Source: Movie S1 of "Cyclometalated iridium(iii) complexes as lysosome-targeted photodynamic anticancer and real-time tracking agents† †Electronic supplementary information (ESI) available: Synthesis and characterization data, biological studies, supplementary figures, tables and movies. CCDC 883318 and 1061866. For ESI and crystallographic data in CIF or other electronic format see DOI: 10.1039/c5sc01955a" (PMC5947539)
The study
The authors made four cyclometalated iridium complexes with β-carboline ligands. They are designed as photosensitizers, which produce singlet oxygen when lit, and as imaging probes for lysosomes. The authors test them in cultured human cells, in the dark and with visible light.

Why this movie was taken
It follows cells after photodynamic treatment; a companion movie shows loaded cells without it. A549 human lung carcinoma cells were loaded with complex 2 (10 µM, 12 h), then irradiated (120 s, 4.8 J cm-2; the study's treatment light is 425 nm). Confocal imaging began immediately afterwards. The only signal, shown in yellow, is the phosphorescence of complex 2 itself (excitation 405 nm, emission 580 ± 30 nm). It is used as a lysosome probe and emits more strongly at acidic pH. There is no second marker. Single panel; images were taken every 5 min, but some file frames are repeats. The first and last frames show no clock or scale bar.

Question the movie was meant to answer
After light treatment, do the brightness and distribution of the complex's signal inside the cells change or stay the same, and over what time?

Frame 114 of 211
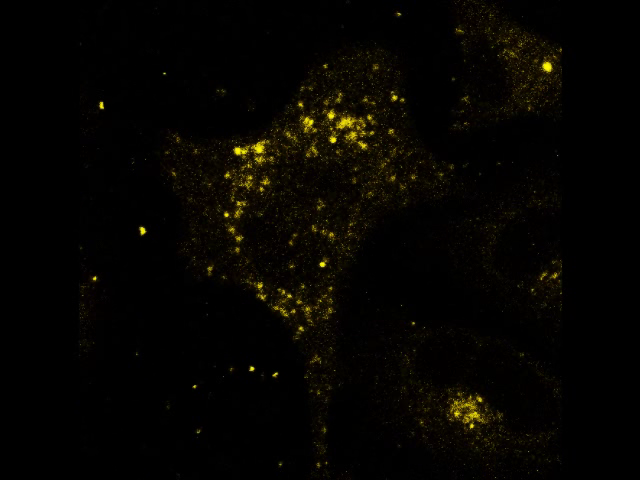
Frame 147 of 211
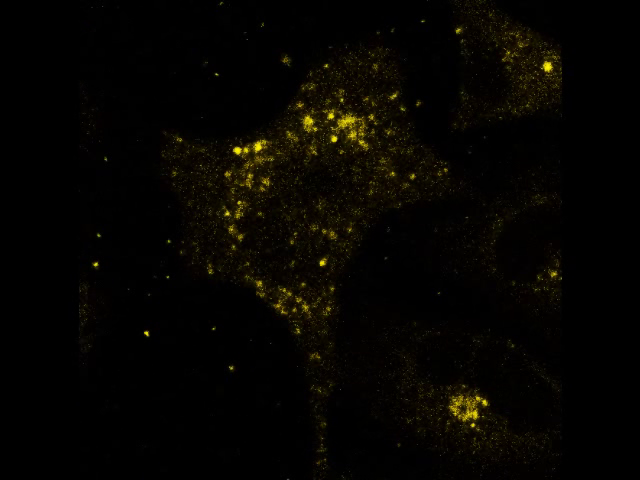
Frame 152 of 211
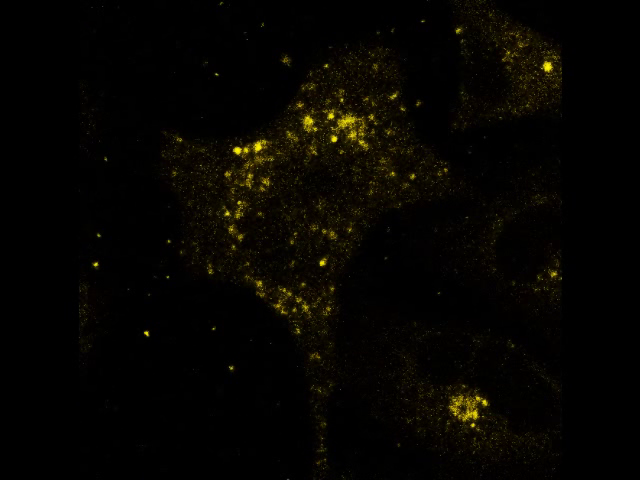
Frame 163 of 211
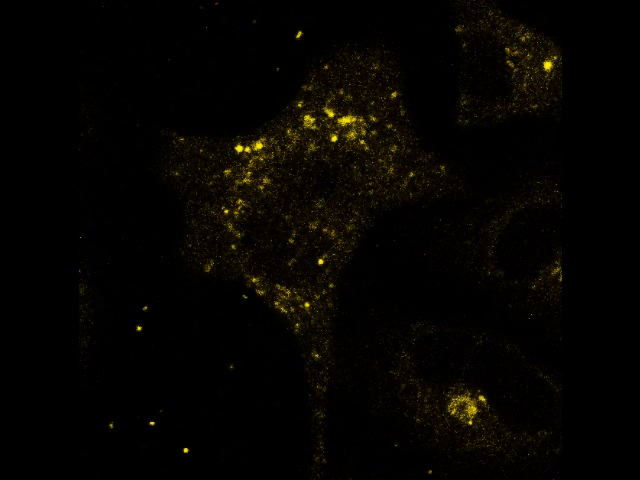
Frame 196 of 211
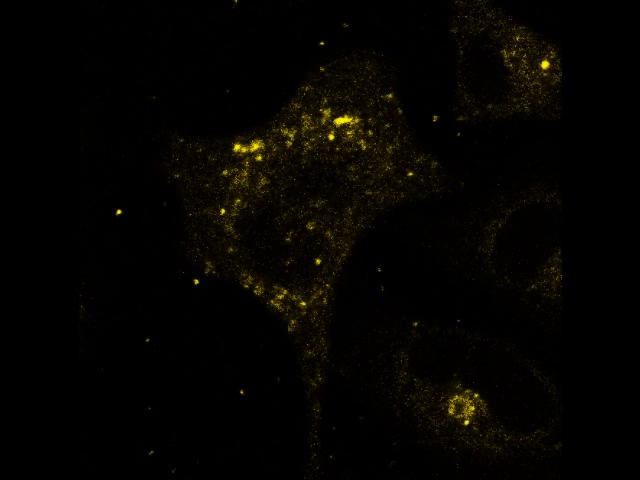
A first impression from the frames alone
Lysosomes compact into a lasting ring around a dim centre beside the nucleus. A scattered group of puncta narrows to a compact cluster, then shows a ring with a dim middle from about 45 min to the end (seen). The other cells do not form one. Lysosomes gathering at the microtubule-organizing centre is known in stressed cells (established). A swollen lysosome or vacuole with complex at its rim, or damaged lysosomes around a structure being engulfed, would look alike (inference). This is an organized response rather than simple loss of signal.

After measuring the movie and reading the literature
Lysosome signal forms a tiny ring beside nucleus
In one of about five light-treated cancer cells in view, the lysosome dye's clump beside the nucleus came to look like a small ring about 1.4 micrometres across over 40 to 60 minutes, but nothing in the movies shows that the cell built it as a response to the light.

No test in these files can show what the ring is or that light caused it: there is no centrosome or membrane marker, z-stack or motor block, and only one main unlit cell. The one test of inward movement that could be run came out against it.

What is seen: in 1 of about 5 light-treated cells, a clump of lysosome probe beside the nucleus looks like a small ring from 40 to 60 min. The file repeats its images, so this is 5 of 13 real images. The ring score rises from 0.08-0.29 to 0.32-0.55, the averaged rim is closed through all eight sectors, about 1.4 um across (scale from Fig. 10), and it is the most ring-like object in the field from 40 min, though narrowly at 50 and 60 min. The other cells in view show none by eye.

What speaks against it: dark spots of similar depth lay within 3 px of the tracked centre earlier (0.25-0.57 against 0.29-0.36 later). Random spots have 95th percentiles of 0.35 to 0.51. A gap in the unlit cell scores 0.46 to 0.64 throughout, although it is irregular and open. Persistence is the strongest point, and a slow cluster would persist anyway.

The gathering is weaker still. Outlying puncta drop from 7-16 to 1-4, but the share of signal within 18 px is 0.82 at both ends, and that signal falls from 72k to 59k. The overall spread did not shrink. Fading of outliers would give this; movement inward is not shown.

The likeliest reading is an ordinary lysosome cluster whose unlabelled core, or a chance gap, became visible as signal thinned. The clump was there at the first image, unirradiated A549 cells in the paper have similar clumps, and a cloud of endosomes near the microtubule-organizing centre is established. Oxidative stress drives lysosomes there in neuroblastoma cells, the nearest result opened; only the ring-like look in one cell is left as new. An active response would need working microtubules, which activated photosensitizers can harm. A vacuole or focus change is not excluded.

The paper prints the ring in its 60 min panel of Fig. 10A without comment and, in the passages read, discusses only fading and diffusion. LAMP1 with gamma-tubulin in z-stacks, counted in lit and unlit cells, would settle it.

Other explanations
(a) Active, dynein-driven gathering of damaged lysosomes round the centrosome, about 0.17. For: fewer outlying puncta; H2O2 and acrolein do this in SH-SY5Y cells in 2 h. Against: no net inward signal; seen in 1 of about 5 cells; photosensitizer activation can slow endosome transport and depolymerise microtubules. Untested here. (b) Label at the rim of a vacuole or one enlarged compartment, about 0.13. For: roundish outline at 50-60 min. Against: granular rim, 78-141 across sectors; hole only about 0.6 um across (inferred). The Fig. 10 bright field shows no obvious vacuole but is low resolution and untimed, so it does not decide. (c) Focus or stage shift revealing an already hollow cluster, about 0.10. For: stage jumps at 20-30 min, falling sharpness and early dark spots. Against: no lateral jump at 35-40 min when the score rises; lateral shifts say nothing on z, and there is no z-stack.

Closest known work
Nearest opened: PMC9670204 (passages): H2O2 or acrolein drives lysosomes to the gamma-tubulin-marked centre through JIP4/TRPML1/ALG2; the spermine/acrolein response is blocked by nocodazole and ciliobrevin D. Same: oxidative stress, juxtanuclear lysosomes. Differs: SH-SY5Y, fixed at 2 h or more, no light, no ring in the passages read. Left as new: only the ring-like look of one such cluster after light treatment, in 1 cell. PMC4930482 (opened, passages): endosomes normally sit in a slow perinuclear cloud near the MTOC; the ordinary baseline. PMC10354229 (opened, passages): pericentriolar lysosome clustering after LPS or starvation; no photodamage. PMC3874004 (opened, passages): photosensitizer activation reduces endosome transport and is linked to microtubule loss, less so for an endosomal sensitizer at low dose. PMC10189857, PMC10788912: search hits only, not opened.

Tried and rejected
RMS and r50 of all signal for compaction: no change, dominated by diffuse background; thresholded masks, puncta counts and radial flux used too, and they disagree. Single-image ring score as proof: rejected, since some random arrangements, early main-cell spots and the dark-movie gap score as high. Tracked contrast alone: rejected as proof, partly circular. The S2 gap as a true dark ring: rejected on viewing, it is an open irregular gap. Repeated frames as evidence of persistence: rejected, 5 real images only. Nine literature searches found no ring after photodynamic treatment, weak evidence since the search sees titles and abstracts.

